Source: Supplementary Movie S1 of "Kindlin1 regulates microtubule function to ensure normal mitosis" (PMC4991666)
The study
The authors deplete Kindlin1, an integrin-binding adhesion protein also found at centrosomes, from mouse skin and from cultured MDA-MB-231 human breast cancer cells, and ask whether it has a role in cell division and microtubules.

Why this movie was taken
It is the control for live imaging of mitosis. The cell was treated with non-targeting siRNA, transfected 48 h before imaging; the companion movies show Kindlin1 siRNA cells. Cells stably express histone H2B fused to DsRed, which marks DNA (shown in grey). Microtubules are not labelled, so spindle position can only be inferred from the chromosomes. Single panel, widefield fluorescence, 40x objective, 37°C. Images were taken every 10 min for 8 h, on five Z planes 1 micron apart; this clip is a short excerpt of 8 frames, some apparently repeated. No clock or scale bar is given, and how the Z planes were displayed is not stated.

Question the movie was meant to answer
In a control cell, how do the chromosomes change in shape, arrangement and position over time, and how do they move relative to the plane of the substrate?

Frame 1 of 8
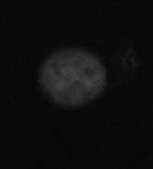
The subject is a human breast cancer cell (MDA-MB-231) whose H2B-DsRed is built into nucleosomes, so the signal follows DNA through division. In mitosis, condensin and topoisomerase II compact chromatin into rod-like chromosomes, the nuclear envelope breaks down, and spindle microtubules capture kinetochores and gather the chromosomes at a metaphase plate. Once every kinetochore is attached, the checkpoint releases APC/C, cohesin is cleaved and sister chromatids part. In other adherent cells, integrin adhesions and retraction fibres help hold the spindle parallel to the substrate, through cortical dynein pulling on astral microtubules, so both daughters stay attached. Kindlin1 sits at integrins and centrosomes, so its loss could disturb the spindle or its orientation; this control-siRNA cell supplies the baseline. Here a plate seen edge-on as a bar would imply a spindle lying parallel to the substrate.

The cell has not yet entered prometaphase: its chromatin still fills one rounded nucleus with a smooth boundary, which suggests an intact envelope. The H2B signal is dim and spread out, as expected of DNA that is not tightly packed, and the darker patches are probably nucleoli. Late G2 is likely if division follows soon, but the faint mottling could also be early prophase condensation, which this blurred, compressed image cannot resolve.

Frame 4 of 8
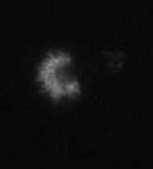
The cell has entered mitosis and is in prometaphase. Its nucleus stayed whole through the first two 10-min steps, shrinking by about a tenth. Only in the last step did the smooth boundary disappear, so the envelope has almost certainly broken down within about the past 10 min. Total H2B signal is unchanged, while the chromatin fills about half the area at nearly twice the brightness, as expected when condensin packs the same DNA. That supports a late G2 or early prophase start.

The chromosomes form a thick horseshoe around a DNA-poor centre, with a fuzzy outer rim where arms seem to point outward. In HeLa cells whose centrosomes both lie on one side of the nucleus at breakdown, chromosomes gather around the nascent spindle in a similar rosette, with kinetochores held on the sides of microtubules (PMC5832872). Chromokinesins and growing microtubules would push the arms out. The centre is therefore probably spindle, perhaps with its poles toward the open side. A ring seen face-on would instead suggest a spindle axis steeply tilted to the substrate for now. The gap may also be chromosomes not yet recruited or out of focus.

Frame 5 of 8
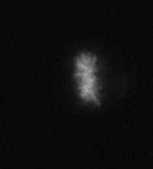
The chromosomes have congressed into a plate, putting the cell in late prometaphase or early metaphase. The H2B signal has gone from an open horseshoe to one compact bar with no DNA-free centre. Kinetochores have probably become bi-oriented, with opposing microtubule pulls and chromokinesin pushing on the arms centring them between the poles. The plate is still thick and ragged, with arms projecting from its faces and a short tail at one end, so alignment may be incomplete; no sister separation is visible.

The bar is a plate seen nearly edge-on, which implies a spindle axis now lying close to the substrate and across the bar. If the horseshoe was a tilted ring, the spindle rotated within about one 10-min interval, probably through cortical dynein pulling on astral microtubules; otherwise chromosomes simply congressed from a curved array. The plate also sits beyond the horseshoe's open side, through chromosome movement, cell movement or stage drift.

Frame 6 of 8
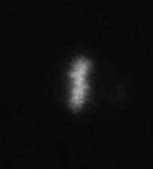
The cell is now in metaphase, with its chromosomes drawn into a tighter plate. The H2B bar has narrowed by about 15% while keeping the same length, its faces look smoother, and the tail at one end is gone, so the straggling chromosomes or arms have probably been pulled in. Bi-oriented kinetochores, pulled toward both poles and corrected by Aurora B where wrongly attached, would centre the sister pairs this way. A small bump remains on one face, and no gap runs along the bar, so no sister separation is visible and the checkpoint may still be active.

The plate stays edge-on, which supports a spindle lying close to the substrate. Part of the narrowing could instead come from the plate turning more exactly edge-on. The bar has also swung by about 13 degrees within the substrate plane and shifted sideways by about a fifth of its length. The swing suggests the spindle, or the whole rounded cell, is still turning, probably through cortical dynein; the shift could be stage drift.

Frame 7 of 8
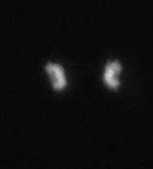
The cell has passed through anaphase onset and is now in late anaphase or early telophase. The checkpoint must therefore have been satisfied since the last frame, letting APC/C trigger separase to cleave cohesin. Two H2B masses now lie about one former plate length apart, roughly across the old plate, and each carries half of the signal to within about 1%, so the DNA has been shared evenly. Kinetochore fibres probably shortened (anaphase A) while midzone sliding and cortical dynein pushed and pulled the poles apart (anaphase B).

Each mass is concave toward its pole, as expected when kinetochores gather at similar distances from it. One set still lies parallel to the old plate, but its sister is turned by about 30 degrees. Each is only a little over half the plate's length yet slightly brighter, so the chromosomes within a set have probably drawn closer together. In human RPE1 cells, chromosome volume is already at its minimum by metaphase and rises in late anaphase (PMC11346515), so clustering is likelier than extra condensation. No lagging chromosome or bridge is visible.

Both sets are similarly focused, which supports division parallel to the substrate, although a Z projection could hide a height difference. Cytokinesis cannot be judged without a membrane marker.

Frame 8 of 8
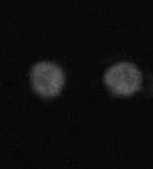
The cell has finished nuclear division, and its two daughter nuclei are in late telophase or early G1. Each compact, curved H2B mass has become a smooth, rounded nucleus with about 2.6 times the area and half the brightness, as expected when the same DNA spreads through a larger volume. Cyclin B loss and phosphatases have probably reversed mitotic phosphorylation, letting chromatin decondense, the envelope close and nuclear import swell the nuclei. Faint mottling may include reforming nucleoli. In human RPE1 cells, chromatin volume about doubles between an early and a later telophase cell (PMC11346515), so swelling of this kind is expected at this stage.

The nuclear centres are nearly 40% farther apart, while the gap between their inner edges widened by only 10 to 20%. Either the nuclei grew mainly into their concave, poleward sides, or they swelled evenly while spindle elongation or the spreading daughter cells carried them outward. DNA alone cannot separate these.

Similar size, H2B content and focus, with no visible bridge or micronucleus, support even segregation and division roughly parallel to the substrate. Abscission remains unseen.

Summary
This control MDA-MB-231 cell completed one apparently normal nuclear division. Times assume one frame per 10 min; no frame repeats, but no clock is shown and skipped frames cannot be excluded. From 0 to 20 min (frames 1 to 3), dim H2B filled one smooth nucleus, consistent with late G2 or early prophase. By 30 min (frame 4), the envelope had almost certainly broken down and chromatin had condensed into a horseshoe around a DNA-poor centre, which is prometaphase. The chromosomes formed a ragged plate at 40 min and a tighter, edge-on metaphase plate at 50 min. By 60 min, two compact sets with equal H2B had separated across the old plate, and by 70 min they had become rounded, dimmer daughter nuclei. Envelope breakdown to anaphase onset therefore took about 20 to 40 min. Total H2B signal stayed nearly constant up to anaphase, so the brightening reflects packing of the same DNA.

From other work, spindle microtubules attach to and align kinetochores. Full attachment then silences the checkpoint, APC/C triggers cohesin cleavage, and the spindle parts the sisters. Cyclin B loss and phosphatases later allow decondensation and envelope reassembly. Integrin adhesions and cortical dynein help keep the spindle parallel to the substrate (PMC4323648). None of these molecules was visible here.

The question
The movie answers the question partly. Shape and arrangement are clear: nucleus (frames 1 to 3), horseshoe (frame 4), plate (frames 5 and 6), two sets concave toward their poles (frame 7) and two similar nuclei (frame 8). No lagging chromosome or bridge is visible. The chromosomes also moved sideways before metaphase, and the sets then parted within the substrate plane.

Movement relative to the substrate is only inferred. The edge-on plate and equally focused daughters favour a roughly parallel division. In the companion movie of a Kindlin1-depleted cell with a toppled division, by contrast, no clear edge-on plate appears and one chromosome set blurs while its sister stays sharp. The horseshoe may be a tilted ring, so an earlier tilt is possible but unproven. Unlabelled spindle poles and unspecified Z display prevent measurement of tilt, and one cell cannot set a baseline.

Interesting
1. The prometaphase chromosomes left one side of their ring open, and the plate then formed toward that side (frames 4 and 5). Both centrosomes may have lain on that side at envelope breakdown, as in HeLa cells that form a chromosome rosette (PMC5832872); late-recruited or out-of-focus chromosomes could also leave the gap, and drift could shift the plate. I am moderately sure the asymmetry is real but unsure of its cause. Labelling centrosomes and kinetochores and imaging full Z stacks each minute would distinguish these.

2. The separated sets are not parallel (frame 7): one keeps the old plate's orientation and its sister is turned by about 30 degrees. The late spindle may be bending, or one daughter may be turning as it re-adheres. I am fairly sure of the angle in the image but not of its cause, since tilt in Z could contribute. Imaging tubulin with an adhesion marker, or dividing cells on adhesive micropatterns, would test it.

3. The daughter nuclei expanded poleward while their inner edges moved only slightly apart (frames 7 and 8). Midzone microtubules may limit inward growth, or outward movement may have offset symmetric swelling. I am fairly sure of the geometry but not the mechanism. Labelling lamin and tubulin, then disrupting the midzone after anaphase, would test this.

